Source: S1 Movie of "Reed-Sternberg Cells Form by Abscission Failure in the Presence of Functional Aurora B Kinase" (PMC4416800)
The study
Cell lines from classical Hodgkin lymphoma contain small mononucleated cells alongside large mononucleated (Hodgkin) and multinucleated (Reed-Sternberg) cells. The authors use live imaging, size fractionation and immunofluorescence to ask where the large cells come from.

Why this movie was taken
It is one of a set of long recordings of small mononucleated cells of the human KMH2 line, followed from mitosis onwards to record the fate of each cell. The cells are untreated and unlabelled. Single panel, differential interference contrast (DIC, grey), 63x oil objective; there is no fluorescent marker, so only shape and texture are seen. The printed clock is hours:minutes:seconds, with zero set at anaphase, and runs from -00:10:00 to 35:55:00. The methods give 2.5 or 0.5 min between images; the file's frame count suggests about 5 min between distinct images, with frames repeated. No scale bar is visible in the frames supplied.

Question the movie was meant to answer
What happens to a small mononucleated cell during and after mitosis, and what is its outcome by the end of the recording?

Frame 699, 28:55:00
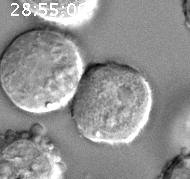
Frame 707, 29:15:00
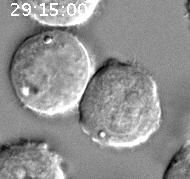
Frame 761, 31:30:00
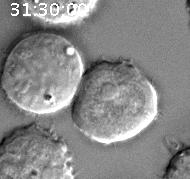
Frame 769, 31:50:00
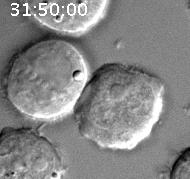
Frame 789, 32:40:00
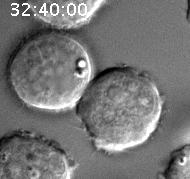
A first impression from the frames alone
One daughter enters an apparent mitosis and stays there for seven hours without a plate, anaphase or furrow, then narrows. Seen: the nuclear border and nucleoli are lost at 28:50, the cell becomes smoothly round, and cord- or bar-like structures appear between 29:25 and 33:20. No plate or furrow follows, and the section is clearly narrower by 35:55. Established: unattached kinetochores keep the spindle checkpoint active, and long arrest can end in death or slippage. The mother formed an aligned plate and divided promptly, so the failure appears within one generation. Inference: the daughter inherited or acquired a defect, or was stressed by imaging. A failed mitosis without furrowing is also one conceivable route to a large polyploid cell, but this cell is shrinking and no such outcome is seen.

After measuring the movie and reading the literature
A daughter cell stalls in its next division
In a movie published as an example of successful division, one of the two daughter cells enters its own division about 29 hours later, is not seen to separate its chromosomes in the remaining seven hours, and ends smaller, possibly dying.

What could not be tested comes first: without a DNA label, z-stack, viability dye, longer record or low-light control, the cause, the spindle state and the final fate of this cell remain open.

What is seen concerns one cell, 1 of 2 daughters in S1. The first division is clean: plate at -10 min, anaphase at 0, two cells at +10 min. At 28:50 the upper daughter loses its nuclear border and nucleoli, rounds up smoothly, and shows bar-like bodies beside a clear zone. Both S4 daughters look the same after entering mitosis, so mitotic entry is well supported. No anaphase, furrow or returning nucleus is seen to 35:55, at least 7 h 05 min. A plate could be hidden in a tumbling cell viewed in one plane.

The narrowing survives its best control: area falls to 0.77 of its earlier value while the sister, in the same frames, stays at 0.97. Contents are remixed at entry. They may slow in the last hour, but that rise is within the sister's range and the same measure did not register death in S3. The image dims by more than half after entry, making late texture unreliable. I infer a prometaphase-like arrest that may be ending in death. Nothing suggests a large polyploid cell forming.

The first reader's contrast with a prompt mother fails, because her entry precedes the file. Other cells are slow too: both S4 daughters stay in mitosis at least about 2.2 and 3.1 h, and the S3 cell dies about 7.7 h after envelope breakdown. Against any line-wide arrest, 4 of 4 mothers shown at anaphase complete it, and 88% of 250 first divisions completed furrowing.

The paper reports death in 6.4% after envelope breakdown, polar chromosomes, and 62% prometaphase among fixed mitoses; KM-H2 is aneuploid. These make slow prometaphase plausible. Stress after more than a day of imaging is as serious a candidate; light prolongs mitosis elsewhere, though by minutes.

The paper does not mention this arrest. Fig 1A's panel labelled 35:55 shows a nucleated upper cell and, by eye only, resembles the movie at about 24:05, so a reader of the figure would miss the outcome. 

Overall: a real, unmentioned instance of a known event. The nearest result is the paper's own S3; what is new is only its occurrence in a daughter counted within a successful division.

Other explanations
1. Imaging or culture stress prolongs the mitosis. For: about 29 h of imaging before entry; S4 daughters are slow after more than 25 h; unexplained dimming from about 30:40; light prolongs mitosis and delays alignment (PMC10620154, a check, but intense 488 nm light, about 20 to 29 min, not hours). Against: sister and visible neighbours stay intact and moving to the end; S3's long mitosis may not follow long imaging (its start time is unknown). About 40%, not exclusive of 2.
2. Intrinsic chromosome instability (unattached chromosomes, multipolar spindle). For: polar chromosomes and 62% prometaphase; aneuploid line, modal 61, cohesion gaps in 10.2% of spreads (PMC3751861). Against: no spindle or DNA marker; CPC normal in fixed cells. About 50%. Rivals 1 and 2 are untested here.
3. Slippage into a polyploid interphase cell. Against: no nuclear outline or nucleolus returns and the cell shrinks. About 5%.
4. Nucleus intact outside the focal plane, or primary necrosis. Against: rounding, bars and clear zone persist over many tumbling frames. About 4%.
5. Shrinkage is focus drift or dimming. Against: sister ratio 0.97 in the same frames. About 8%; lifting of this one cell is not excluded without a z-stack.

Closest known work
Nearest: PMC4416800 (source, opened): S3/Fig 1C, death in mitosis about 7.7-7.9 h after envelope breakdown in the same line. Same: hours in mitosis without anaphase. Left as new: only that it also happens to a daughter in the movie labelled successful, unmentioned, with shrinkage and no blebbing.
PMC10620154 (passages read): light prolongs mitosis and delays alignment in RPE1; minutes, fluorescence light.
PMC3751861 (passages read): KM-H2 aneuploid, cohesion gaps in 10.2% of spreads; fixed spreads, no timing.
PMC5432067 (passages read): small and big Hodgkin cells, giant cells by re-fusion; no mitotic timing in the passages read.
PMC4044692, PMC5278668 (openings only, not opened): long arrest can end in death.
Rengstl et al. 2013 known only through citations; not found by search.

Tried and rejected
Interior texture normalised to image median: rises in both daughters as the image dims, so it does not show late loss of chromosome texture. Unmasked frame correlation: inflated by a nearly stationary droplet; the masked version leaves only a weak late slowing, within the sister's range. S3 as a positive control for slowing at death: failed, correlation stayed 0.16-0.24 with a fixed centre, including during death. 'The mother divided promptly' rejected: the file starts at metaphase, 10 min before anaphase, so her time since entry is unknown. Computed match of Fig 1A to the movie: could not be run.

